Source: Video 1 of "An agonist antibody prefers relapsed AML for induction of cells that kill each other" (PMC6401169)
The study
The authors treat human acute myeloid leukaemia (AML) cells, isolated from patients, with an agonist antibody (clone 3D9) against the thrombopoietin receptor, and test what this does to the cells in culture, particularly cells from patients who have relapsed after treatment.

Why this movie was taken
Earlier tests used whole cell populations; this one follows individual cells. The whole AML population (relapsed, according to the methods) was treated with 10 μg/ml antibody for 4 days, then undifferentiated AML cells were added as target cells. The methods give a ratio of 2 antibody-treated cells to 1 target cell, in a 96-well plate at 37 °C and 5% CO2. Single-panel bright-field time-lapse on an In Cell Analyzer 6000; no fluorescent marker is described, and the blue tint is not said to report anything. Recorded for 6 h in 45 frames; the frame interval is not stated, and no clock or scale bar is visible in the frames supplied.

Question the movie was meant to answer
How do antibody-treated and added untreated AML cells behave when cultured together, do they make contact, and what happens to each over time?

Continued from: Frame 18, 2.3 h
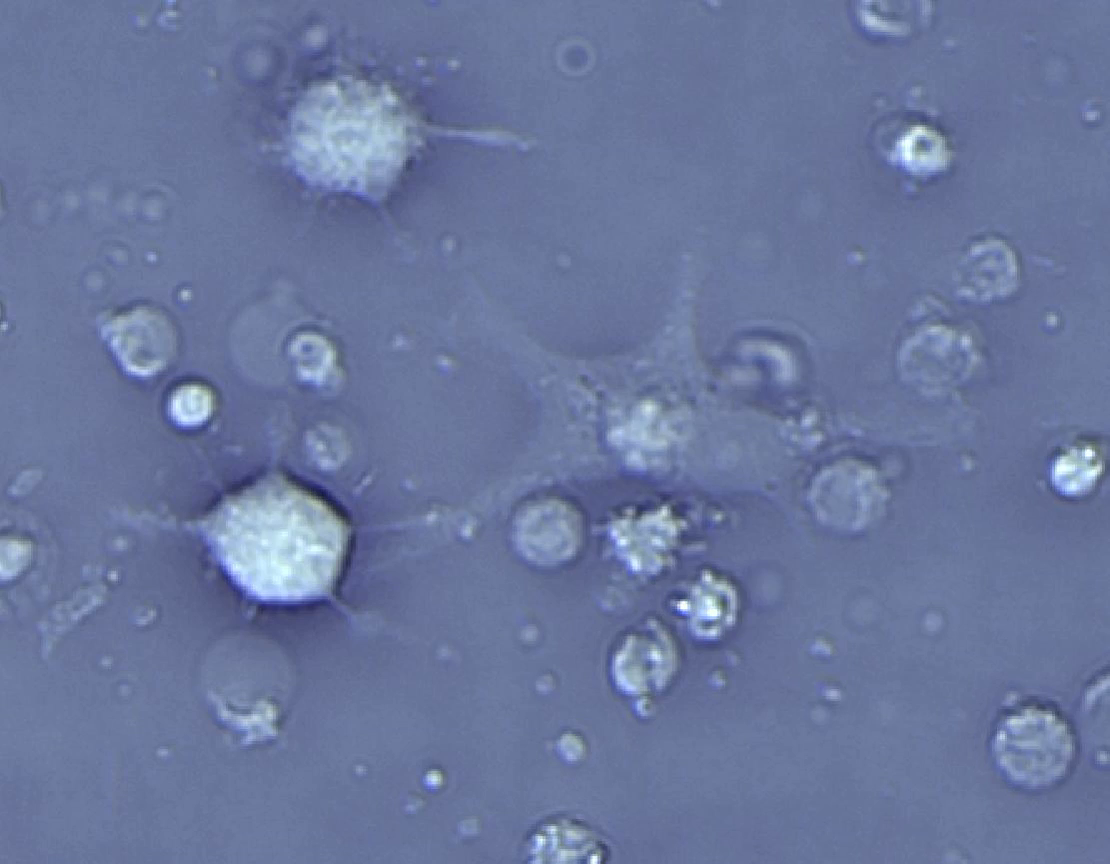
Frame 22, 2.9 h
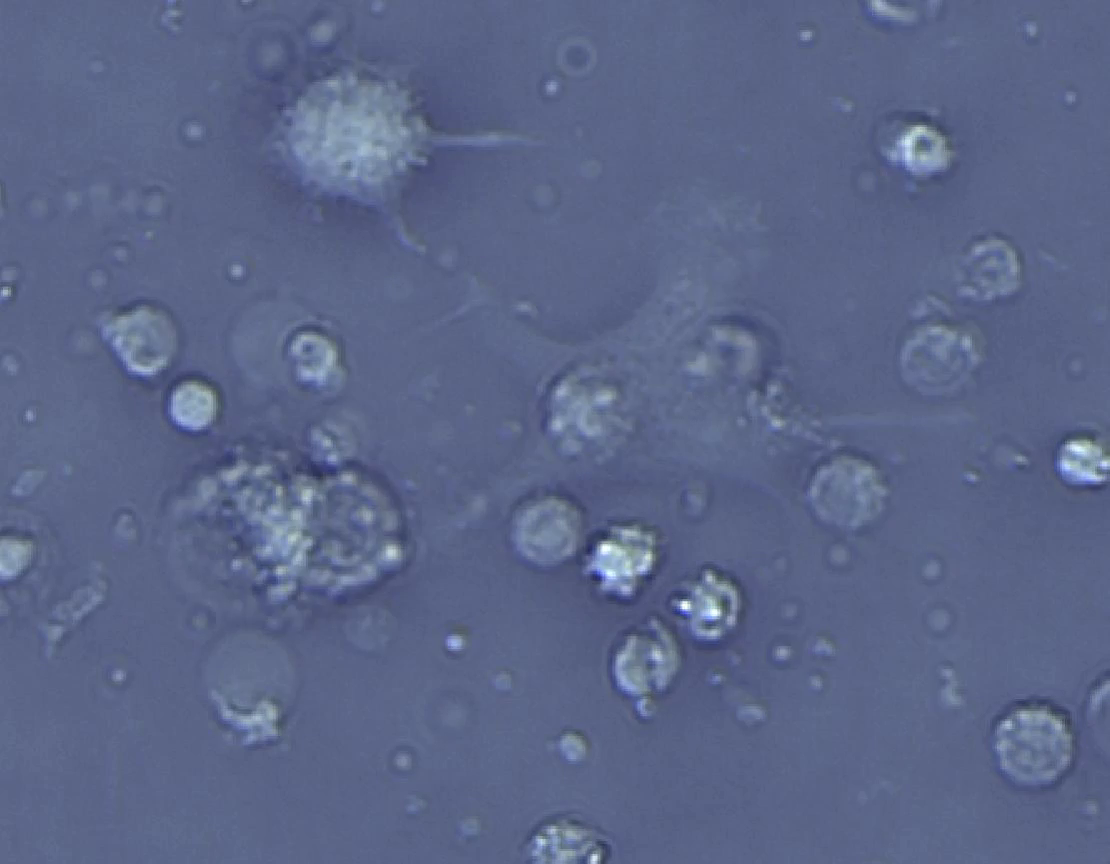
The polygonal cell dies abruptly. Its corners soften by 2.6 h, but it still looks intact and anchored. By 2.7 h it has lost its compact, refractile body and become a swollen, granular mass with small bodies around it, and by 2.9 h it has spread into two lobes with a pale bulge. Such rapid collapse with swelling suggests membrane failure and lytic death, although violent apoptotic blebbing could begin similarly. Its own processes vanish, leaving a small pale disc where the lower one had been swollen, perhaps a sealed-off fragment. The spread cell's arm, which had overlapped the bridge, stays faintly in place. No neighbour visibly attacks the polygonal cell, and because it was probably a treated cell, death here is not confined to presumed targets.

The spread cell survives, broadening its upper arm into a thin, fan-like sheet. The lumpy body slides toward the opposite side while the presumed nucleus stays behind, so it moves across the cell rather than with it. A round cell with a bright crescent, on that flank since the start, now overlaps the sheet, which suggests adhesion. The upper thick cell extends its lower process almost to the spread cell's shoulder, where contact is possible.

The fragmenting cell compacts, then looks knobbly again, still fitting apoptosis.

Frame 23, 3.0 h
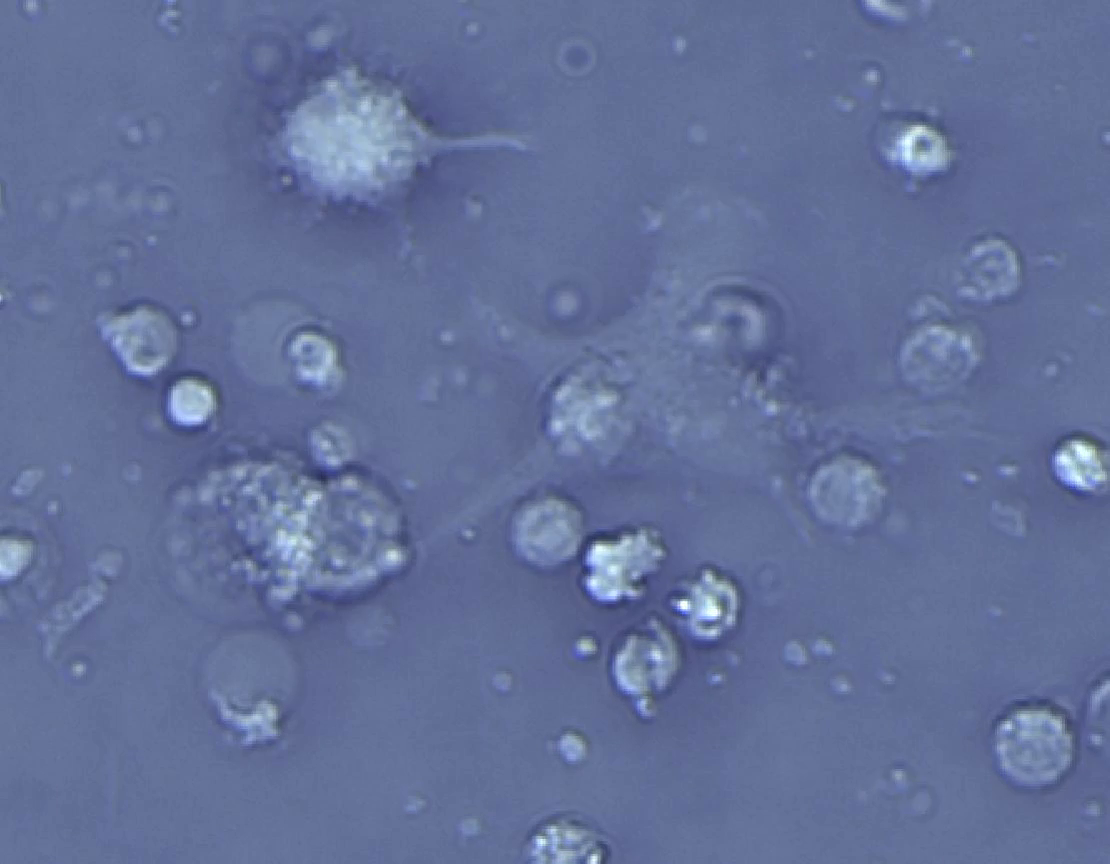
The spread cell keeps its arm toward the dead polygonal cell after that cell's own process has gone. The arm is now straighter and better defined than at 2.9 h, and its tip reaches, or nearly reaches, the bright spot on the carcass's edge. Renewed tension along an anchored arm, or cytoplasm refilling it, would explain this. It could be sensing debris, as phagocytes do, but it might simply follow old adhesions, and nothing is being taken up. On its far flank, the narrow straight process becomes a broader, feathery one, so protrusion continues on several sides.

The upper thick cell withdraws its lower process to faint remnants while keeping its spike, so its possible contact with the spread cell's shoulder did not last. The polygonal cell's remains keep their two lobes, with granules more dispersed in the swollen one, consistent with lost internal structure. The fragmenting cell bulges into larger lobes, still fitting blebbing, and its round neighbour stays intact.

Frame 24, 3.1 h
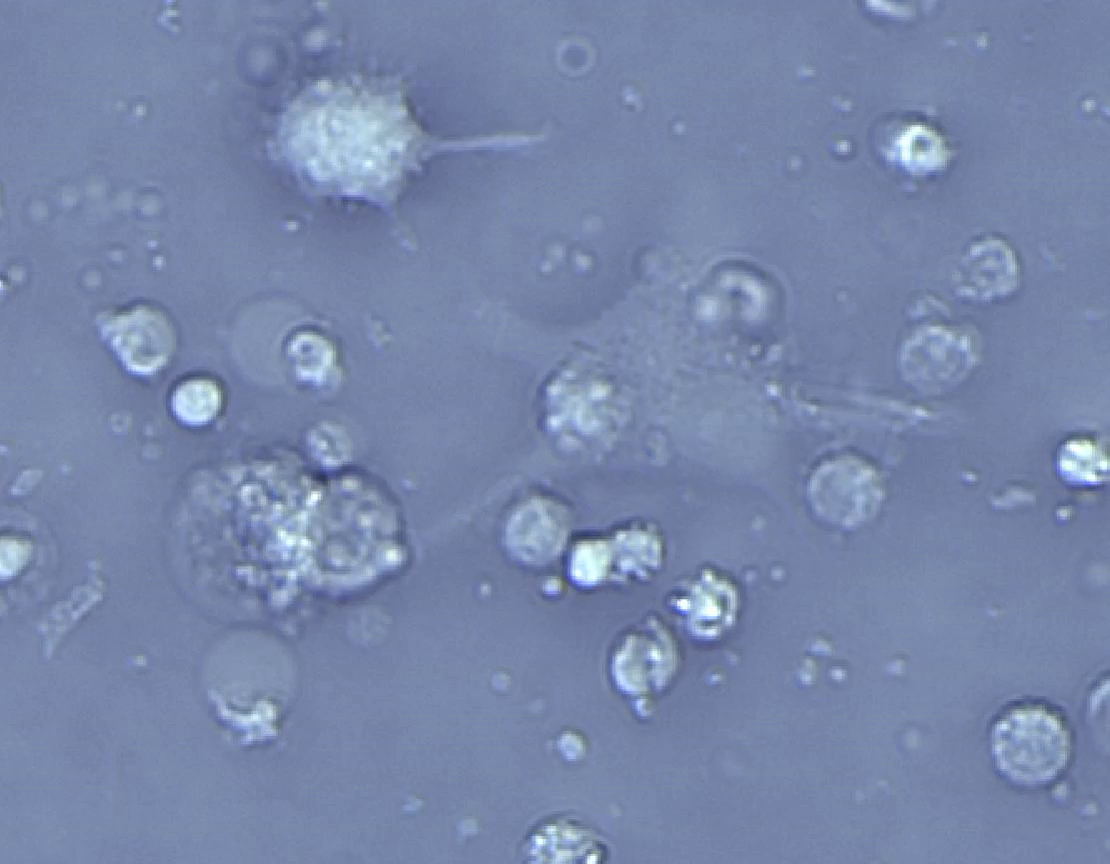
The dying cell beside the spread cell is breaking into separate compartments. Its irregular lobes have resolved into a smooth, highly refractile sphere joined to a duller, knobbly body. This fits late apoptosis, when cortical contraction divides a shrinking cell into membrane-bound pieces, and the compact sphere is probably condensed content. Two apposed cells could look similar, but the pair occupies the same place as the earlier mass. The round neighbour now lies almost against the sphere and keeps its normal outline, so it shows no sign of being harmed or of engulfing it.

The spread cell loses its upper fan while its far-flank feathery process condenses into straight, nearly parallel strands, probably by actin bundling or by tension on retraction fibres. The fan was therefore a short-lived protrusion, not a lasting change of polarity. Its faint arm still points to the dead polygonal cell without visible uptake. The upper thick cell extends its spike slightly and forms a short, pointed lower stub.

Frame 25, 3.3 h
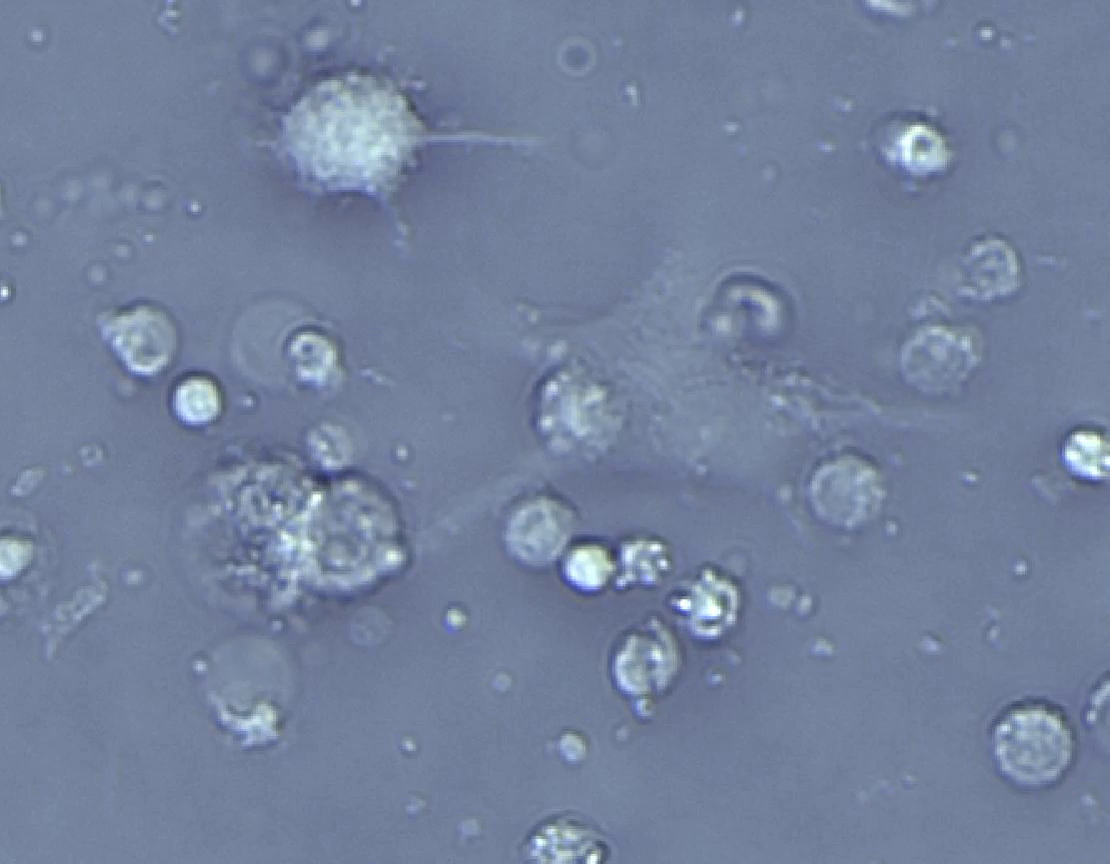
The dying cell beside the spread cell continues to break up: its refractile part rounds into a smooth sphere, while its partner shrinks to a small cluster of beads. This fits apoptotic bodies forming as the cell loses volume. The round neighbour now touches the sphere but stays smooth and intact, with no sign of uptake.

In the polygonal cell's carcass, the swollen lobe loses its smooth outline and its granules spread loosely, which supports membrane failure and lysis; the adjoining lobe keeps a clear border, so it may be a sealed remnant or another cell.

The spread cell's far-flank strands turn from straight to kinked and ruffled nearer the body. Tension there has probably fallen as an anchor slipped, although renewed membrane ruffling could look similar. Its opposite shoulder draws into a fine, pointed process, and the arm toward the carcass appears broader, still without visible engulfment. The upper thick cell holds its spike at the same length, so its main anchor there is stable.

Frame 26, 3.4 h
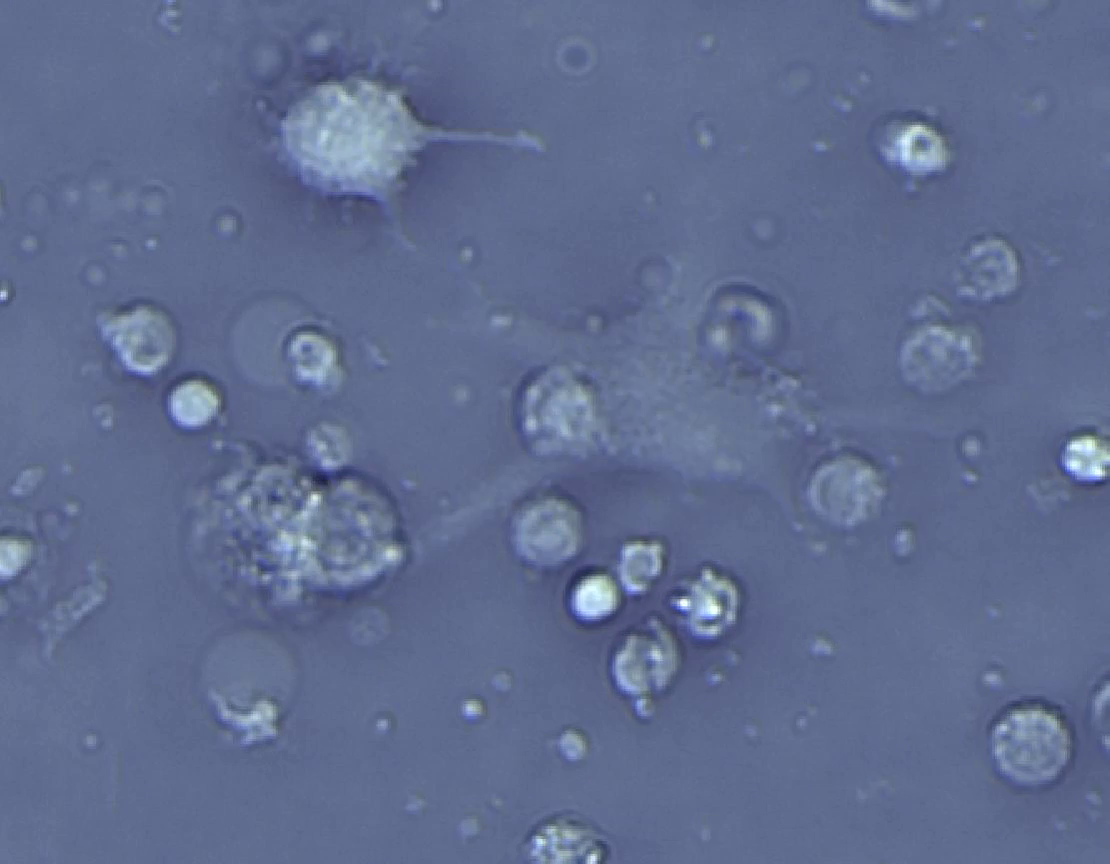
The dying cell's two parts swing around each other without being captured. The refractile sphere slides off the round neighbour, so that touch was weak or incidental, but it stays about the same distance from its own partner, meeting it at a narrow point. A thin tether probably still joins them. The partner's beads give way to a small, smoother-edged body with a pale centre, perhaps a resealed apoptotic compartment, although rotation could look the same. The round neighbour stays intact.

The spread cell pulls in its ruffled far-flank strands to a short granular patch, continuing the loss of anchorage there. The lumpy body reaches the cell's opposite edge, at the base of the arm facing the carcass, and takes on a sharply shaded rim, as a raised, rounded cell would. The spread cell's smooth nuclear region stays behind near the middle, so this is carriage or crawling of a separate body and not a shift of the cell's own bulk. The lower margin curves inward more strongly, and the arm's tip takes nothing up.

The upper thick cell draws its body into a taper at the spike, which gains a knobbed tip, and its lower process lengthens finely.

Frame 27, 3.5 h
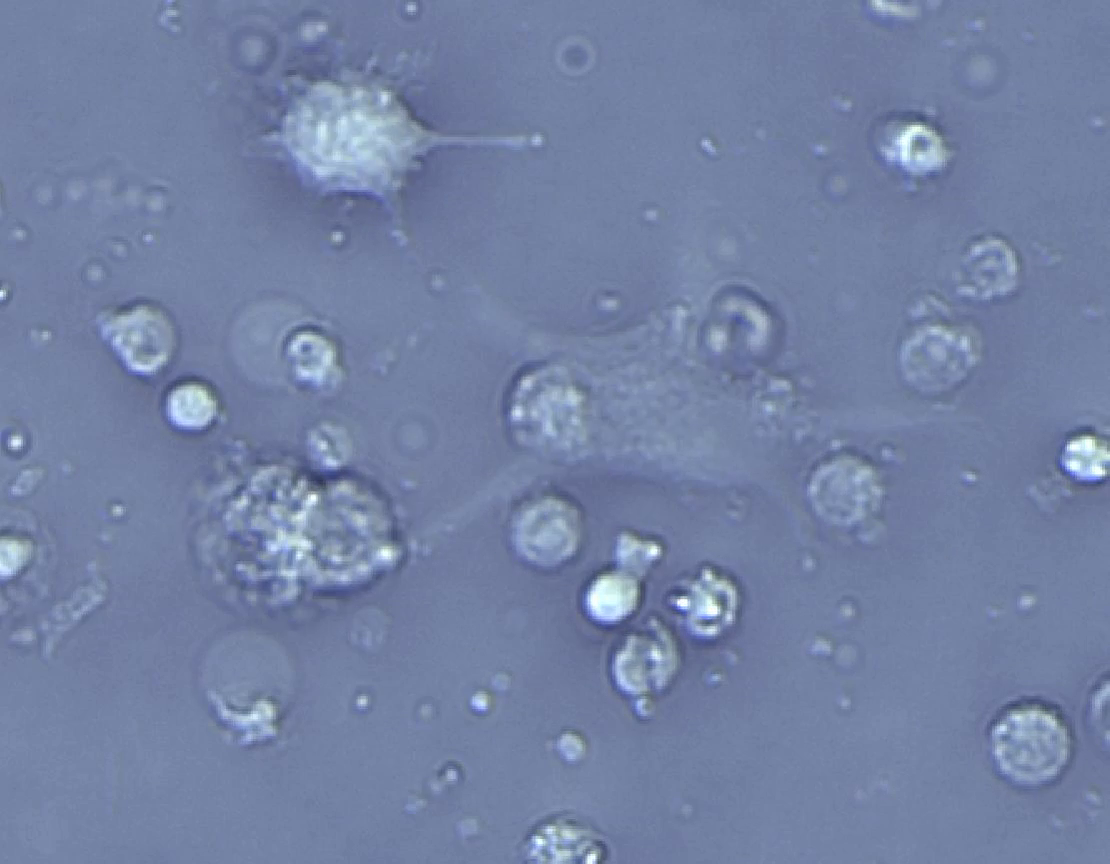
The spread cell shifts its protrusive effort toward the upper thick cell. Its shoulder, which pointed sideways at 3.4 h, now sends a thin, pale arm up toward that cell's lower process, probably by new actin-driven spreading. A small gap still seems to separate the two tips, so contact is not shown. The margin beside this arm curves inward more sharply. The lumpy body bulges slightly further at the same end, overhanging the spread cell's edge as a separate rounded cell would. The arm toward the carcass persists without uptake.

The upper thick cell thins its spike to a straight shaft with a beaded tip, while its lower process becomes shorter and beaded. Fine bristles show more clearly around its body, perhaps retraction fibres, though focus could contribute.

The dying cell's refractile sphere remains against its partner, which has changed from a rounded body to a waisted, forked piece with a broader neck toward the sphere. This supports two connected compartments of one cell. The round neighbour stays intact.

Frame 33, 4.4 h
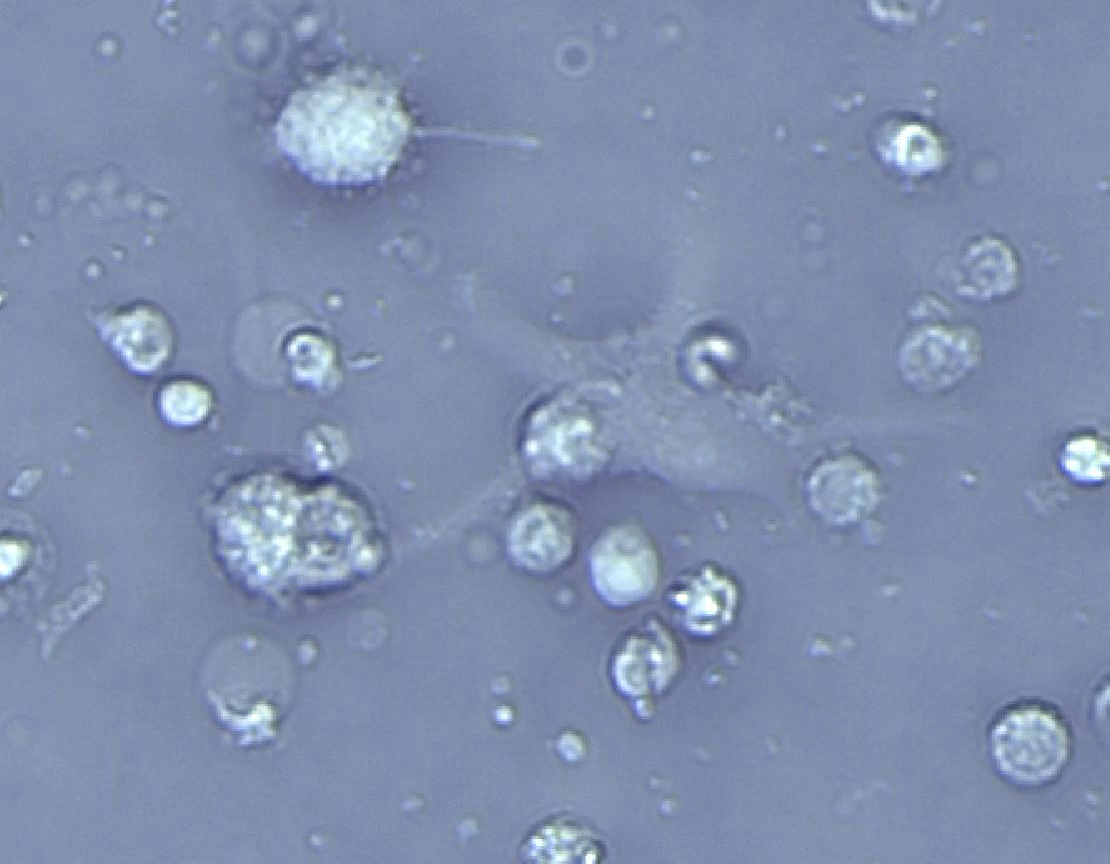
The dying cell beside the spread cell stops dividing into lobes and becomes one body again. Its forked part rounds against the refractile sphere by 3.8 h, their boundary broadens, and by 4.4 h they form a larger, duller ovoid. They were therefore probably connected compartments throughout. Swelling with lost refractility suggests water entry on the way to secondary necrosis, though one body enclosing the other could look similar.

The polygonal cell's remains draw their scattered granules into a compact, sharper-edged pair of lobes, and by about 4.2 h the granules have almost stopped rearranging. That fits violent blebbing followed by collapse into a still corpse.

The spread cell's two arms lengthen upward around a deepening concave edge, and its nucleus, with a clear central spot, stays in the middle. The lumpy body slides down to the lower margin, close to the intact round neighbour. The clump-containing round cell, at this flank since the start, moves fully onto the shoulder and comes into sharper focus, so it has probably settled and adhered; uptake is not shown. The round cell at the far lower corner has barely moved for over two hours and now carries a small pale knob, either a bleb or attached debris.

The upper thick cell rounds slightly but keeps its spike and lower process; drifting material hides the latter at 4.4 h.

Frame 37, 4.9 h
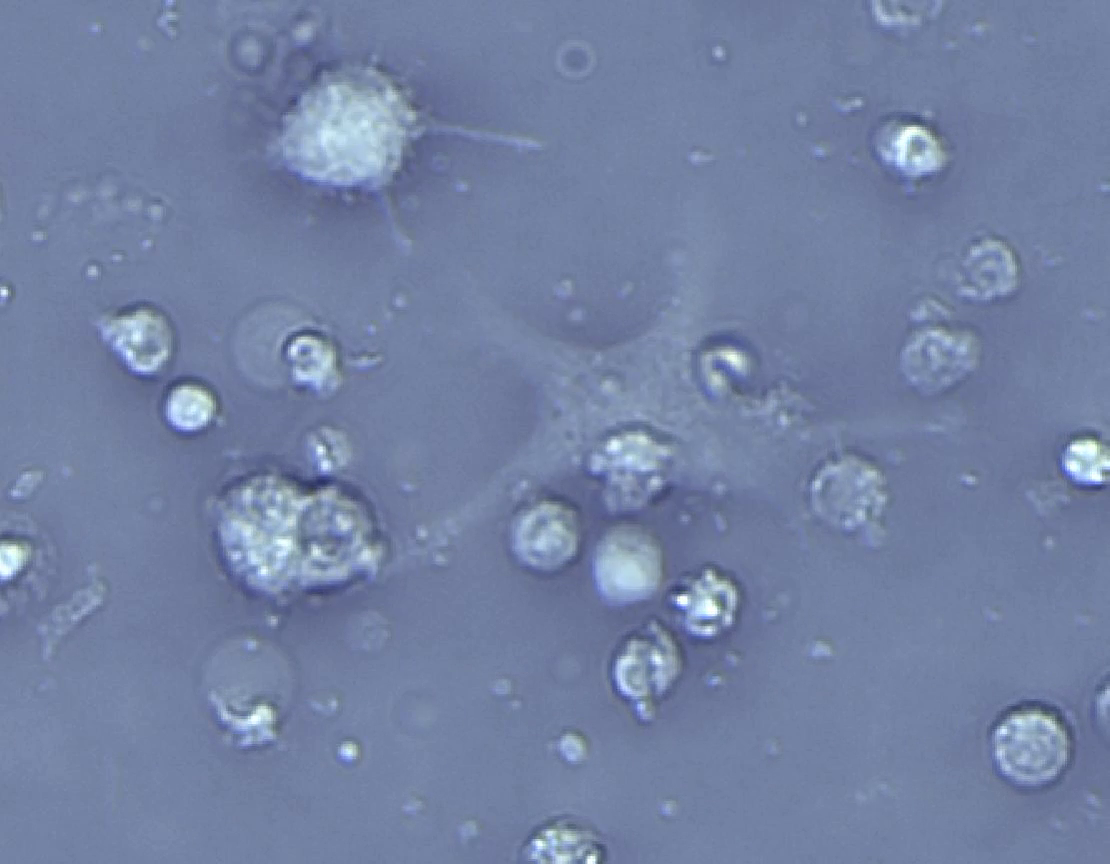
The lumpy body on the spread cell keeps behaving as a separate, living cell. From 4.4 to 4.6 h it travels back along the lower margin and roughens from a rounded outline into irregular knobs; it then slows, and by 4.9 h has a bright cap and a duller lobe projecting past the margin. The spread cell's nucleus is visible beside it, so it is not that nucleus. It could be a blebbing cell crawling on the surface or carried by cortical flow, and a cell already taken inside cannot be excluded in bright field. Blebbing here would suggest stress or early apoptosis on contact, not proof that contact caused it.

The spread cell stays anchored as a star with taut, inward-curving edges, and its arm still reaches the polygonal cell's carcass without visible uptake. The clump-containing cell stays on its shoulder, shifted slightly outward and not engulfed. The round cell at the far lower corner stays put while its interior turns coarser between 4.4 and 4.6 h, which may be early damage in a cell that has kept close contact for hours.

The upper thick cell turns more angular with its lower process extended. The dying ovoid grows smoother and more uniform, still with a closed outline.

